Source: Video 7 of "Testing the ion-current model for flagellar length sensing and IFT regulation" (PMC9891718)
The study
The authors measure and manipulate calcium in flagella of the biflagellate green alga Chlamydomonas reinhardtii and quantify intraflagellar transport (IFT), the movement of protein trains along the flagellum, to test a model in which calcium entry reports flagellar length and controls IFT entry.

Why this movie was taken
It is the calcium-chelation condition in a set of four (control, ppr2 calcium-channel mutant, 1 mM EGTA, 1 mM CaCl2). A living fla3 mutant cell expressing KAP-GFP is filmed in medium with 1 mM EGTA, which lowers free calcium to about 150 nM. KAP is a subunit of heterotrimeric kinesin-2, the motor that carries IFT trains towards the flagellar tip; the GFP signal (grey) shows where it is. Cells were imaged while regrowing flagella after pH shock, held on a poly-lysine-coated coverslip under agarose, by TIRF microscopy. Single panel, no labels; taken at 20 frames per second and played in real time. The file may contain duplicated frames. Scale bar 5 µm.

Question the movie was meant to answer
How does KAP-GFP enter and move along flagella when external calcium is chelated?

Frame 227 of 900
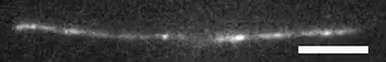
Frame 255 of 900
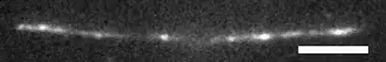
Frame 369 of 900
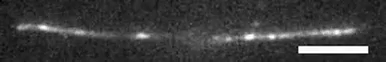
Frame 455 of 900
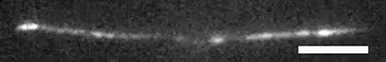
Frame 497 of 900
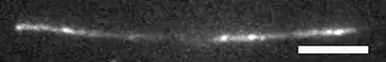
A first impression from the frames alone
Long stalls occur at about the same short distance inside both flagella, and the site in the brighter flagellum is used twice. Seen: KAP clusters hold position for about 5 s in the dimmer flagellum and almost 4 s in the brighter one. Each sits roughly 1 µm from where flagellar signal begins, and the late stall in the brighter flagellum lies within a fraction of a micrometre of the earlier dim waiting cluster. Other trains pass both long stalls at normal speed. Known: the axoneme has nine doublets, so trains on different doublets can pass. Inference: a proximal zone beyond the transition zone may act as a checkpoint or adhesion-prone region on individual doublets, which random stalling would not place so similarly. The control cell also shows long stalls, so low calcium need not be the cause, and three events are few.

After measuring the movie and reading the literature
Stalled transport trains just inside each flagellum
In one alga cell, three motor clusters stopped at about the same short distance inside its two flagella while at least four others went straight past, but stops in four other movies did not favour that place, so a built-in checkpoint is not established.

First the limits: this is one cell with three stops; no marker of the transition zone, glass contact or membrane cargo was imaged; and the position did not clearly repeat elsewhere.

The stops are real. Kymographs show clusters of a kinesin-2 subunit coming in on ordinary train tracks and standing still near the base. In the dimmer flagellum one slows at about frame 195, creeps 0.3 µm outward, and holds to 351, 1.3-1.6 µm inside the signal onset. In the brighter flagellum a faint cluster waits about 1 s at 1.2 µm (605-640), and a strong one stays from 781 to the end at 1.3-1.6 µm. Two of three are therefore long. Four trains pass the two long stops.

One or two later arrivals in the dimmer flagellum do not pass. A second spot stands half a micrometre behind the first at 321, and at 351 they leave as one bright train at 2.3 µm/s. That some trains pass and another waits suggests a block on one track, presumably one doublet; this is inference from one clear event, and brightness did not settle merging.

Is there a special zone? In this movie the evidence is mixed: 3 of the 4 strongest shaft stops lie 1.0-1.6 µm inside the onset, but 3 of 15 when weaker ones are counted. Artificial stops were recovered everywhere, so distal ones are not hidden. Elsewhere, 2 of 4 movies have a stop in that window, including control, so low calcium is not required; but only about 3 of 20 strict detections fall there, 2 of 14 in video 9. Favourable p-values (0.0009, 0.003) rest on windows or lists chosen afterwards and non-independent events; a wider window gave 0.06. On the right, speed shows no dip at the site.

The cause is untested. The onset may be where the flagellum enters the evanescent field, yet train contrast revealed no contact point. The source paper's Figure 4A (EGTA, F2) plots the dimmer flagellum's stall and release without comment, and Figure 7 and its supplement treat paused trains restarted by calcium. PMC3679542 already reports adhesion pauses, uniform along the flagellum at normal calcium, and immotile trains near the cell body when calcium is removed. What remains new is one queue with joint release, and an unproven position.

I put sporadic stalling of this known kind at 70%, a proximal zone at 20%, a local fault at 7% and artefact at 3%.

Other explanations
1. A proximal zone or obstacle on individual doublets, about 1.0-1.6 µm inside the onset. About 20%. For: 3 of 4 strongest events in this movie; a similar stop in a control flagellum and in both flagella of video 9; two hand-set binomial checks for 3 of 9 stops gave 0.003 (0.3 µm window) and 0.06 (0.9 µm window), and a pooled KS test gave p 0.0009. Against: windows and counts were chosen after seeing the data; the KS list of 11 contains split events, two permanent ppr2 spots and base glare; only 3 of about 20 strict detections elsewhere; most of the ~20-25 trains per flagellum pass; no speed dip on the right (2.19 µm/s at each step from x 214 to 274). On the left, speed near the site was lower (1.8-2.2 against 2.7 µm/s), which may include the stall and 2-frame sampling.
2. A local fault peculiar to this cell (bend, damage, a spot on the glass in the right flagellum). About 7%. For: the right pair agrees better in image coordinates (0-0.2 µm) than in the flagellum's own frame (0.2-0.4 µm). Against: does not explain the left stop.
3. Artefact: debris or focus. About 3%. Against: both long stops arrive on train tracks and the left one leaves as a moving train; the spot beside the left site (162,28) had faded by frame ~200.

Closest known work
PMC3679542 (opened), nearest. Same: IFT27-GFP trains pause in both directions; with calcium depleted, immotile trains accumulate near the cell body (Fig. 5B by caption). Differs: pausing uniform along the length at normal calcium; no fixed distance, follower queue or joint release in the passages read. Left as new: one KAP-GFP example of a follower held behind a stall and released with it, and an unproven position.
PMC9891718 (source, opened): plots the same left stall and IFT54 stalls; no position analysis.
PMC11770126 (opened): stoppages in a VashL mutant at crossings, inferred collisions on a shared doublet; no such site in the passages read.
PMC5451262 (opened): trains queue at the basal body before entry; mentions stationary IFT inside flagella.
PMC11043347 (listing only): C. elegans entry across the transition zone.

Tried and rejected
Tests that cannot be run: registration to a transition-zone marker, glass contact, membrane cargo, doublet identity. Came out against or inconclusive: contact point from train contrast (none on the right); additive brightness of the joint train (pair 783, released 614±20, stall alone ~340); repeat of the position in other movies (3 of about 20). Automatic tracking of passing trains locked onto the stall, so passing rests on kymographs and peak times. Consecutive kept frames all differ, but only every second frame was decoded, so duplicates were not excluded. Drift: edges stable to ~2 px in the left stall, leftward shift after ~650. Video 9 onset on the left is uncertain because the base fades gradually.

